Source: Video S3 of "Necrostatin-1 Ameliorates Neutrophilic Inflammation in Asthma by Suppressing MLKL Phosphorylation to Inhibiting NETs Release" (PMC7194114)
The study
The authors study neutrophil extracellular traps (NETs), web-like DNA and protein released by neutrophils, in asthma with many airway neutrophils. They use patient sputum, a mouse asthma model and cultured human neutrophils, and test the drug necrostatin-1 (Nec-1), known as an inhibitor of RIP1 kinase.

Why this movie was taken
It is one of four live-imaging conditions: control, PMA alone, PMA with 50 µM Nec-1 (this movie) and PMA with 100 µM Nec-1. PMA (25 nM) is a chemical commonly used to induce NETs. The cells are neutrophils from the blood of healthy donors, in six-well plates at 36 °C. Grey is transmitted light, showing cell shape; green is Sytox Green, a DNA dye that does not cross intact membranes. The two are overlaid in one panel. Images are 5 min apart; the printed clock runs from 0:00:00 to 4:00:01. The methods put the first image at 30 min of PMA stimulation, so clock zero is probably not the moment of drug addition. Scale bar 100 µm.

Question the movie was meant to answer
How do cell shape and Sytox Green staining behave over 4 h in neutrophils given PMA together with 50 µM Nec-1?

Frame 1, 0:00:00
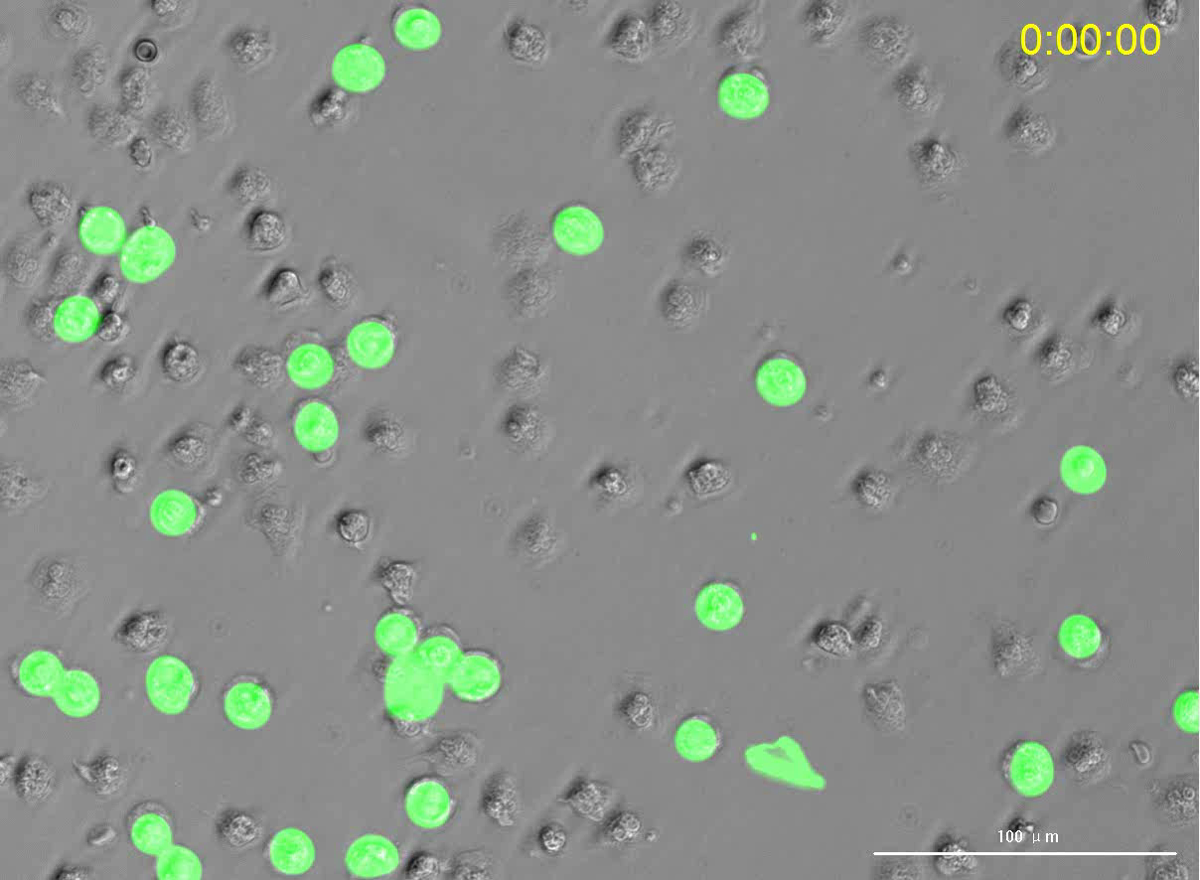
These are human blood neutrophils, short-lived phagocytes with lobed nuclei and granules rich in elastase and myeloperoxidase. From other work, PMA activates protein kinase C, which drives NADPH oxidase to make reactive oxygen. Granule enzymes then reach the nucleus, chromatin decondenses, and over a few hours the nuclear envelope and plasma membrane fail, releasing DNA as a NET. Sytox Green reports the membrane failure, because it lights DNA only once it can get in; by itself it does not separate NET release from other lytic death. Nec-1 tests whether RIP1 kinase activity contributes, though at 50 µM off-target effects are possible.

Most neutrophils still exclude Sytox, so their membranes are intact. Many are flattened with ruffled, granular bodies, as expected of adherent, PMA-activated cells, while others remain small and compact. Roughly a quarter, about 30 cells, are already permeable: Sytox fills rounded bodies about 15 µm across with no clear lobes, suggesting swollen chromatin, although saturated signal could hide lobes. This is early for PMA-driven NET release. Damage during isolation is one explanation, but the untreated field starts with only two such cells, so handling alone may not account for them unless wells or donors differ. One irregular smear and a broad patch within a cell cluster may be DNA that has already spilled out. These cells form the baseline against which later deaths must be counted.

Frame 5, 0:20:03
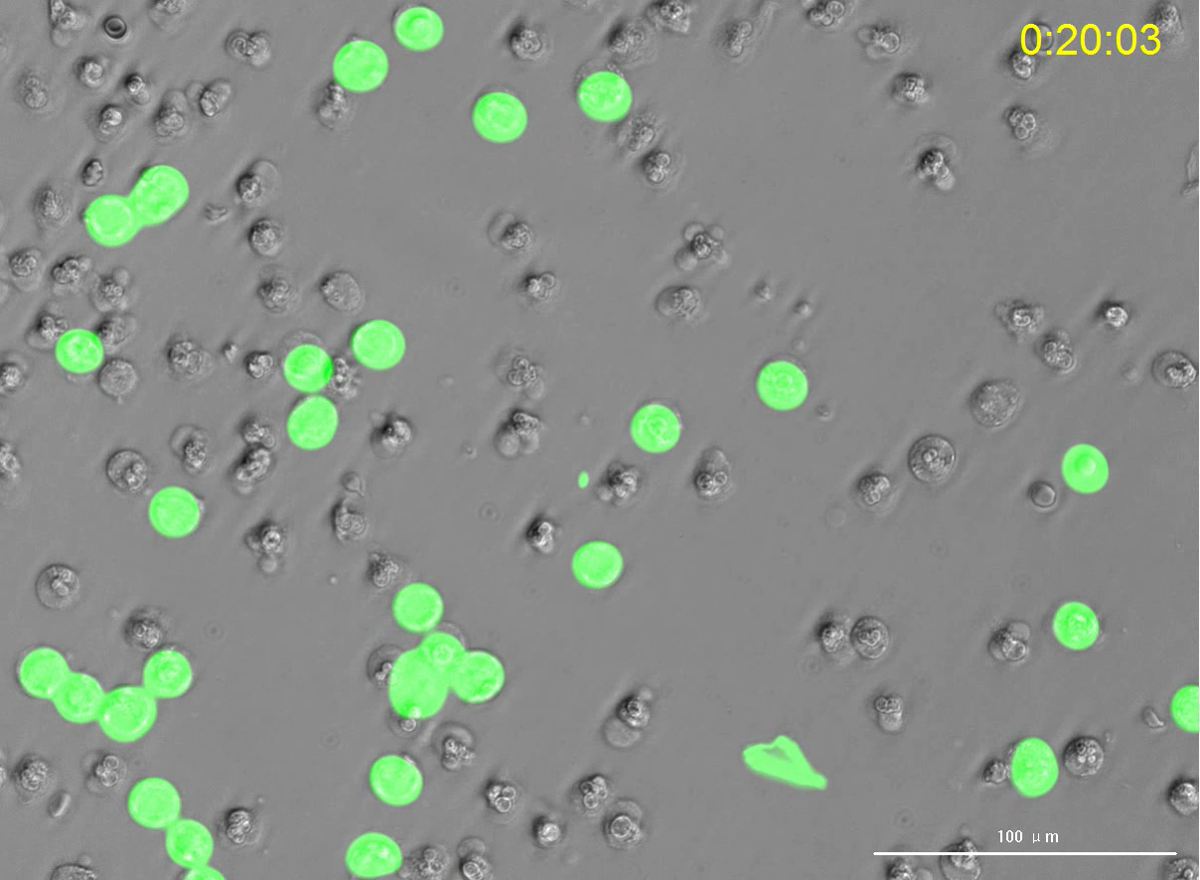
The intact neutrophils are giving up their spread, adherent shape while their plasma membranes still hold. Flattened, ruffled cells retract into compact bodies, and by about 10 to 15 minutes many carry smooth, clear blebs free of granules. Blebs like these probably form where membrane lifts off a weakened or contracting actin cortex and cytoplasm flows in. In other studies of NET formation, actin disassembly and rounding precede chromatin release, but early apoptosis can also cause blebbing. Small rounded bodies grouped inside many cells look like nuclear lobes, so their chromatin has probably not fully decondensed; a few cells are already larger, smooth and round, perhaps swelling.

The Sytox-positive population stays near 30. Apparent new positions reflect dead, loosely attached cells drifting, some into contact with others, rather than fresh permeabilization. This supports early death as a baseline: remodelling comes before any new lysis here. Whether Nec-1 shapes it needs the PMA-alone movie.

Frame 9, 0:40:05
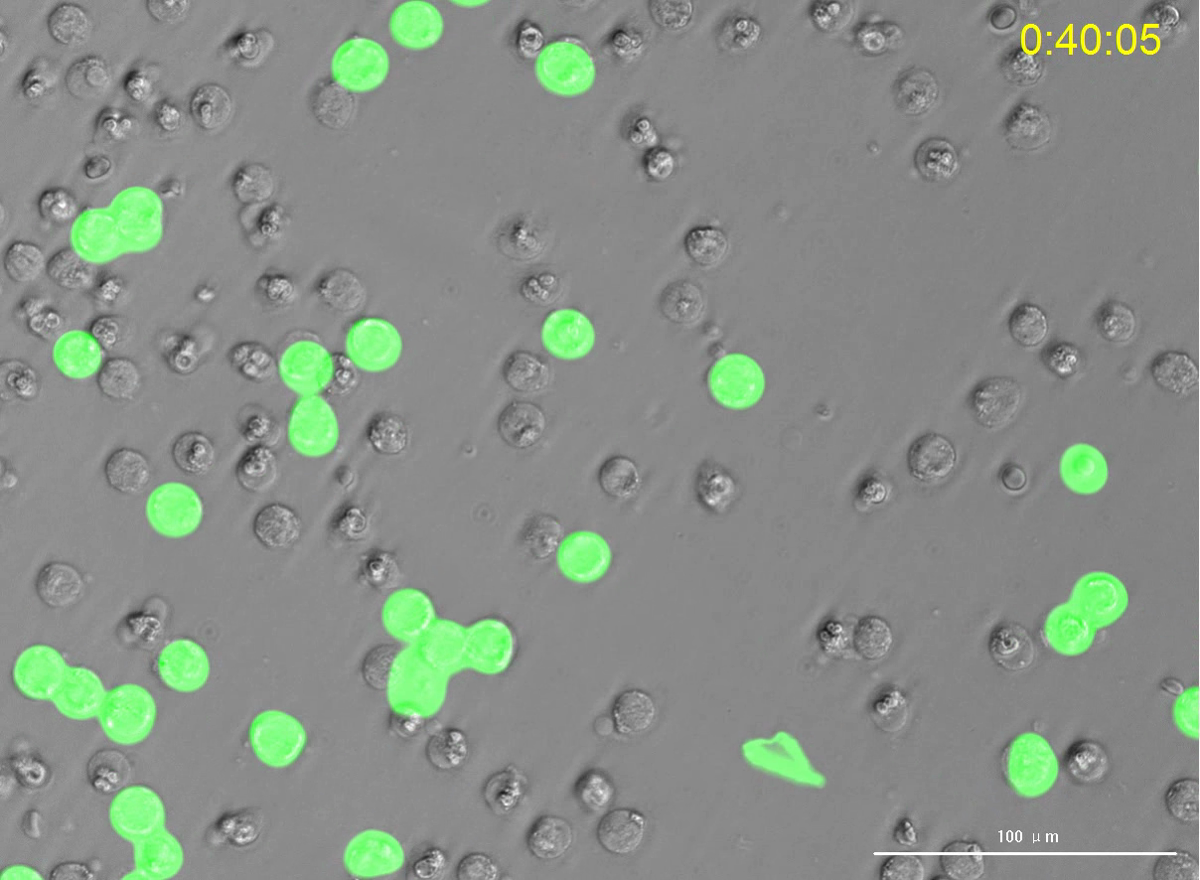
Many intact neutrophils are passing from the blebbed stage to round, swollen bodies about 15 µm across while their membranes still exclude Sytox. Over successive frames, large clear blebs broaden and merge back into the cell body, granular texture spreads through the whole cell, and the grouped lobes fade. The lobed nucleus is probably rounding up and its chromatin decondensing as the actin cortex gives way, which in other studies precedes NET release. The nucleus is unlabelled here, so general swelling on the way to lysis is an alternative. Apoptosis now seems less likely for these cells, since they enlarge and smooth out rather than shrink and fragment.

The change is asynchronous: neighbours of round cells remain compact, lobed or blebbed. I see no clear new permeabilization, because dead cells drifting across the field edges explain the apparent newcomers. So 50 µM Nec-1 does not prevent this shape change in many cells. It does not seem to delay it either: in the PMA-alone movie most neutrophils are still flattened or lobed at this clock time, so rounding here runs ahead, though with one field per condition donor or well differences are possible.

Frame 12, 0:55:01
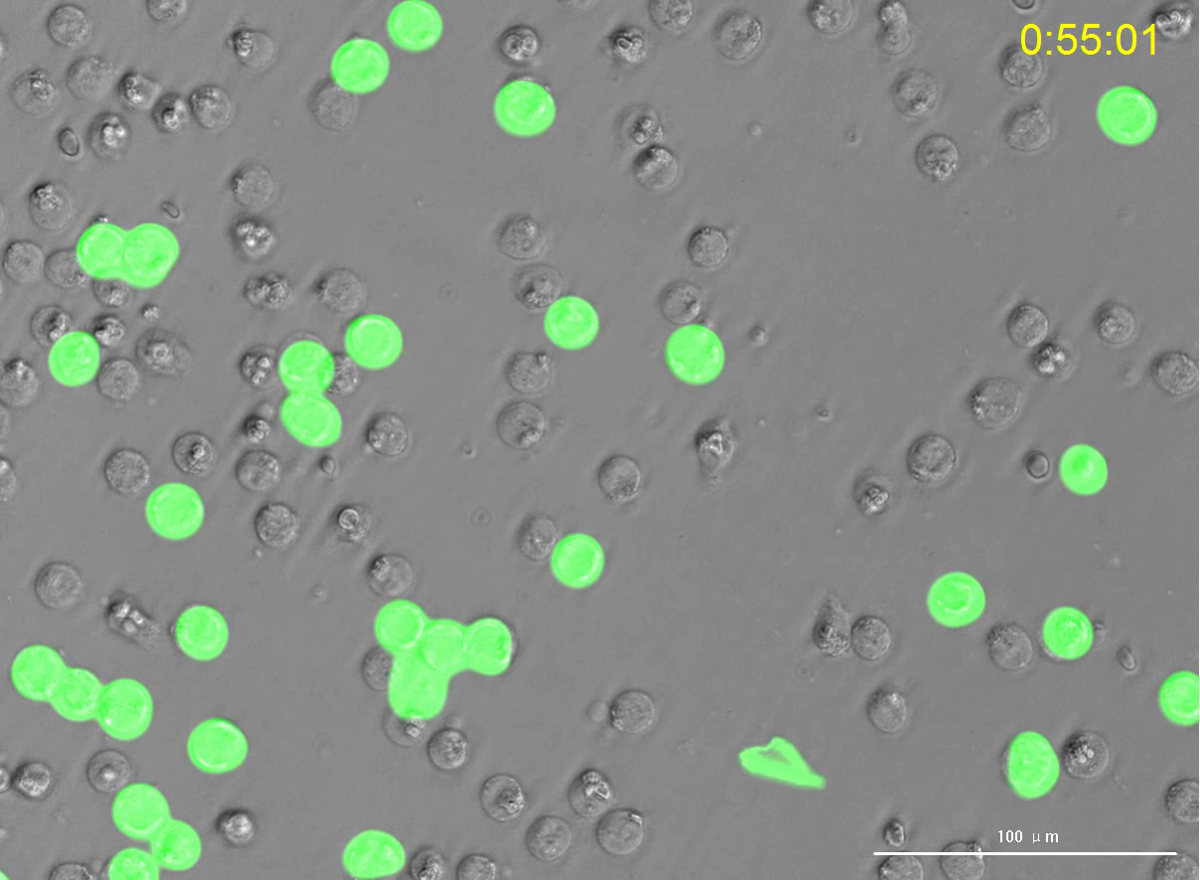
More neutrophils are completing the change to a round, evenly granular body, and each does so quickly although the population is spread out in time. In one cell beside a Sytox-positive pair, and in another that still carried a clear bleb, the refractile lobes fade and the granular texture evens out within about 10 minutes. This fits nuclear rounding and chromatin loosening, though general swelling remains possible with the nucleus unlabelled.

Cells that were already round stay in place at nearly the same size and still exclude Sytox. The round state is therefore a lasting intermediate, with membrane rupture as a separate, later step if it comes. A few lagging cells instead push out a tail or irregular veil, suggesting residual actin-driven motility or loosened membrane.

I see no new permeabilization: one Sytox-positive cell drifts in from the edge, and the touching pair separates, showing no lasting DNA bridge between them. Nec-1's contribution to this delay is untested here.

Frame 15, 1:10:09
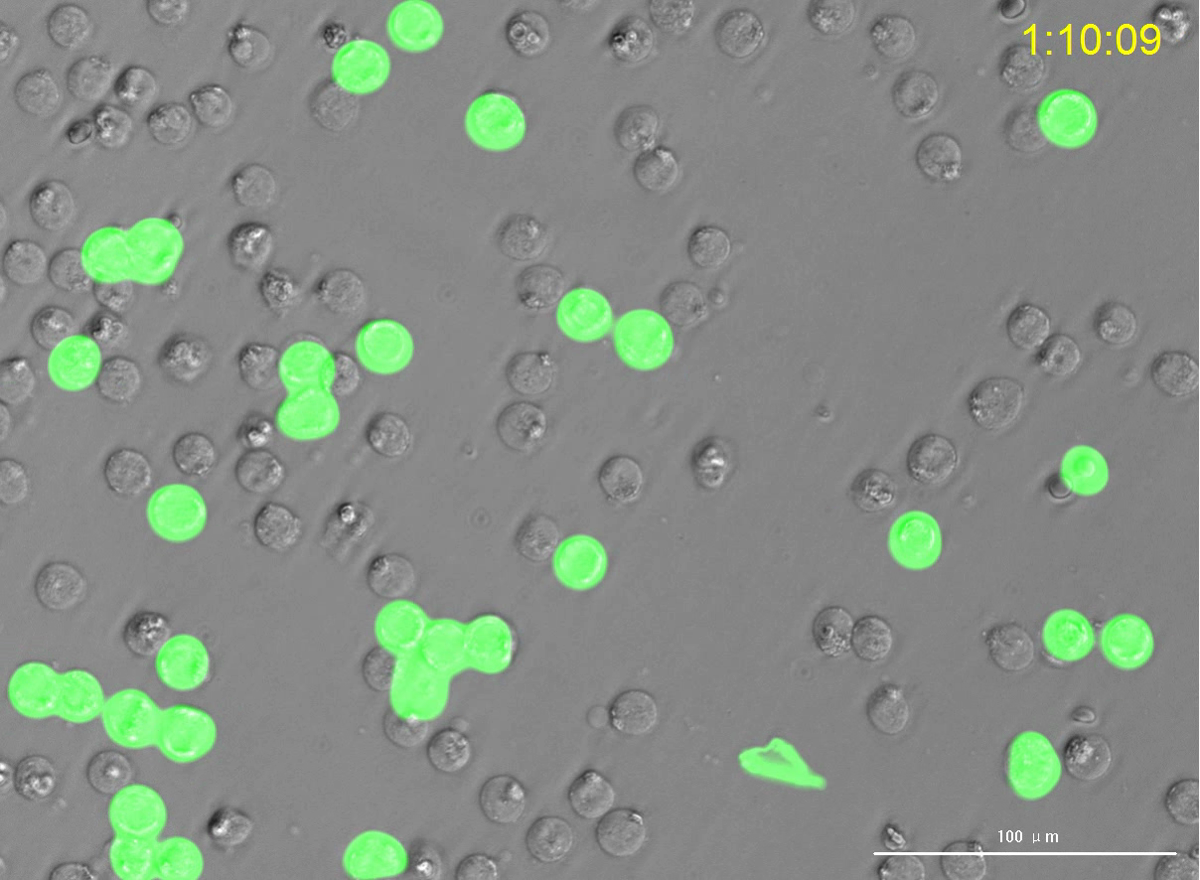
The lagging neutrophils are now joining the round state, and their plasma membranes still hold. The cell whose veil stretched away from its round neighbour draws that veil in within 5 to 10 minutes. It ends as a rounded body with granular, refractile material gathered at one side and a clearer zone opposite. Another cell retracts its tail but stays compact and brightly lobed, so losing protrusions does not require the nucleus to have loosened. Elsewhere, several refractile cells become larger and evenly granular, consistent with the proposed nuclear rounding. The protrusions were therefore transient, probably the last output of a failing actin cortex.

No neutrophil newly admits Sytox: all 33 or so stained bodies, including the smear, trace back to earlier ones. Dead cells drift and form new pairs, while intact round cells keep their places, suggesting that they remain attached. With 50 µM Nec-1 present, rounding thus proceeds well ahead of any new lysis, but whether the drug creates that gap remains open.

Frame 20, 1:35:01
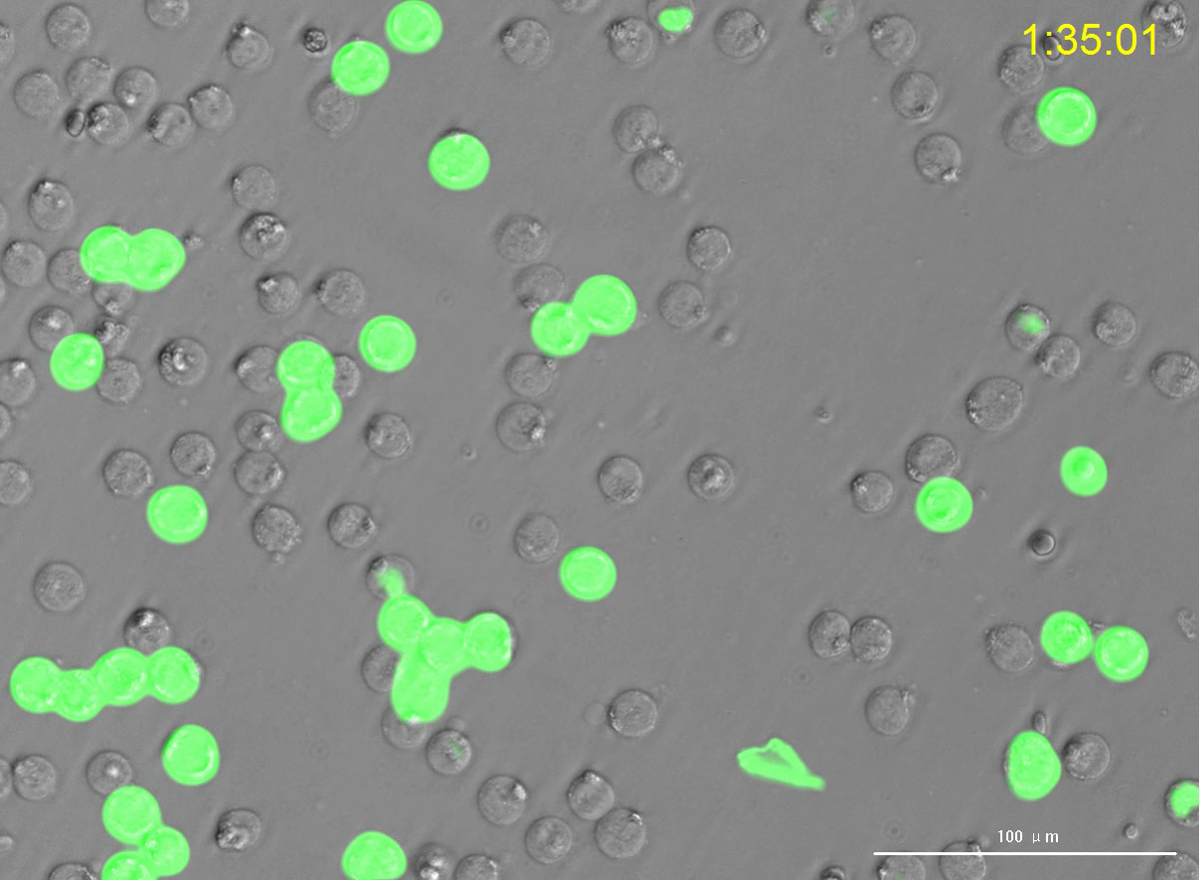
The first round neutrophils are now losing their membrane barrier, so the later, separate step anticipated earlier has begun. Sytox first appears as a faint spot in a round cell at the upper edge and in another at the side edge by about 1:15. A third follows about 5 to 10 minutes later, and one above the dead-cell cluster by 1:30; at least two more are just detectable. All four clear cases were already round at 1:10.

Their signal starts in one part of the cell and brightens or spreads over 10 to 20 minutes, unlike the uniform staining of the early dead. This probably means dye seeping through a small breach onto the nearest accessible chromatin, although it could outline chromatin still confined to part of the cell. Most stained DNA remains within the cell outline. A stained tongue reaches the cluster, possibly escaping DNA, but overlap is not excluded.

Meanwhile, several remaining lobed, refractile neutrophils become round and evenly granular. PMA with 50 µM Nec-1 therefore still permits lysis, in few cells so far.

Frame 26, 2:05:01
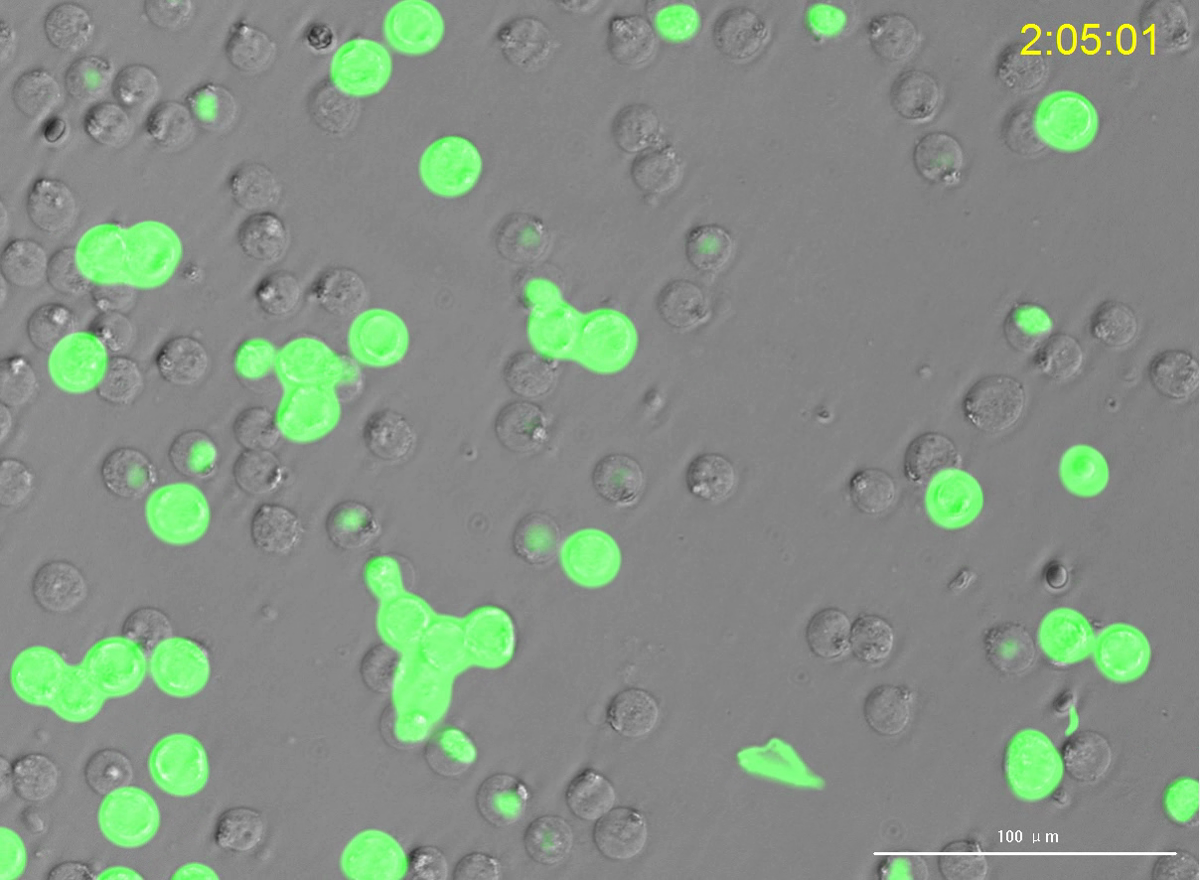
Membrane failure is now spreading through the round neutrophils. At least a dozen more admit Sytox, scattered among cells that still exclude it, so each cell seems to run on its own clock. In two cells beside dead pairs, signal is faint at 1:40 and strong by 1:50, so the barrier gives way over about 10 minutes. Others are still faint at 2:05.

The stained DNA first shows as a spot and then widens into a compact, usually off-centre body inside a persisting cell outline. In cells that leaked recently it is about 5 to 8 µm across at 2:05, in the earliest about 10 to 13 µm. One cell that was faint at 1:35 widens from about 5 to 11 µm over these 30 minutes and still holds its DNA. Dye spreading through chromatin, chromatin loosening, or simply stronger signal could each widen the body. Its persistence suggests that Sytox outlines chromatin held in the nucleus or by remaining cytoplasm, perhaps partly decondensed.

The earlier tongue at the dead-cell cluster now looks like such a body overlapping its neighbour, and the thin stained strand drifted in from the edge. I see no spreading web, so this shows lysis but not clear NET release.

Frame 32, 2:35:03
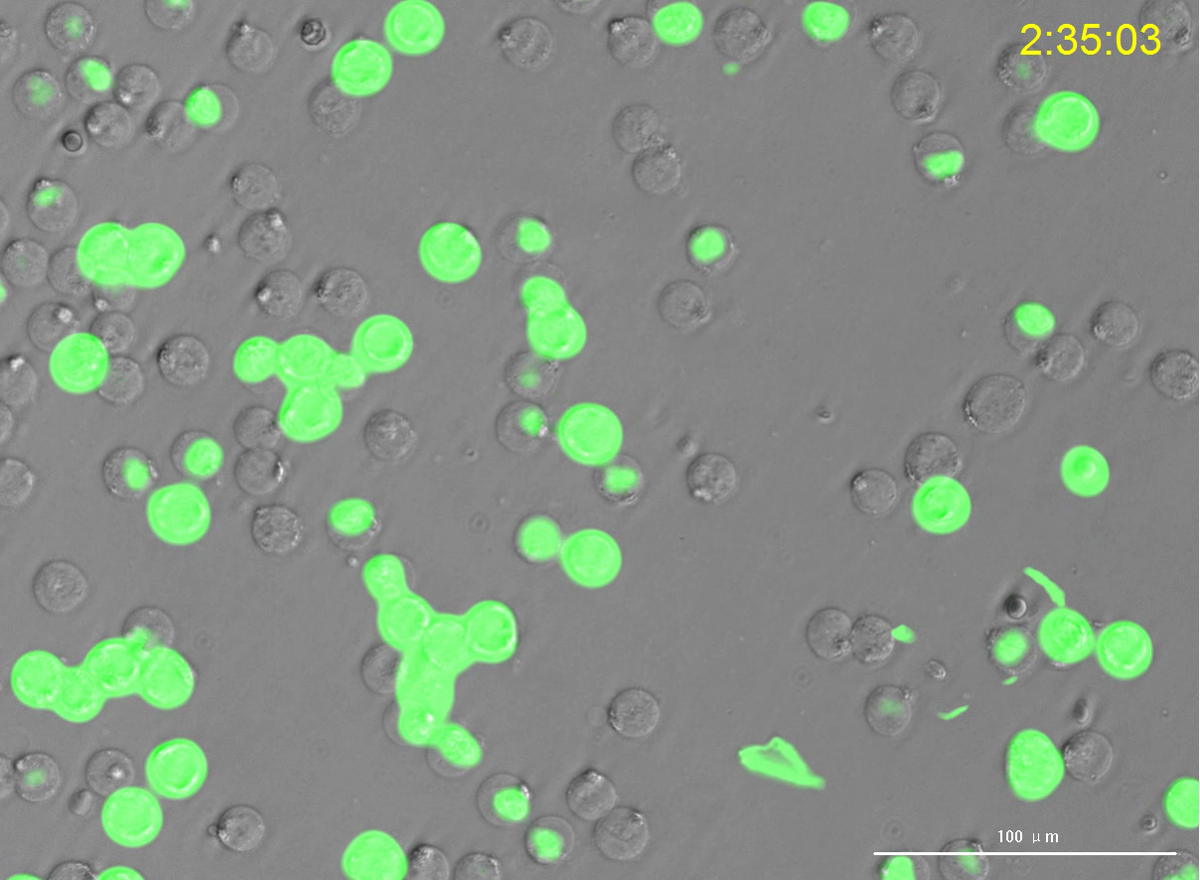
Round neutrophils continue to lose their membrane barrier one by one, and many that were only faintly permeable now stain strongly. About a dozen more admit Sytox, while about 50 round neighbours still exclude it, so the population remains asynchronous. The speed varies too: one isolated cell goes from faint at 2:10 to bright by 2:20, whereas another is first faint near 2:20 and still at about a third of full signal at 2:35. Breach size or chromatin accessibility might explain that spread.

The brightening DNA still sits mostly off-centre inside a persisting cell outline. Stained bodies keep widening: those of 5 to 8 µm at 2:05 are now about 9 to 12 µm, and the largest reach 13 to 14 µm. This could be chromatin swelling after lysis, but stronger, saturated signal alone would also widen them. One beside an early-dead cell now fills much of its outline.

Short stained strands and specks move among the cells and change position between frames. They are probably loose DNA debris; I cannot trace them to a rupturing neutrophil. With 50 µM Nec-1, lysis therefore continues, still without clear web-like NET spread.

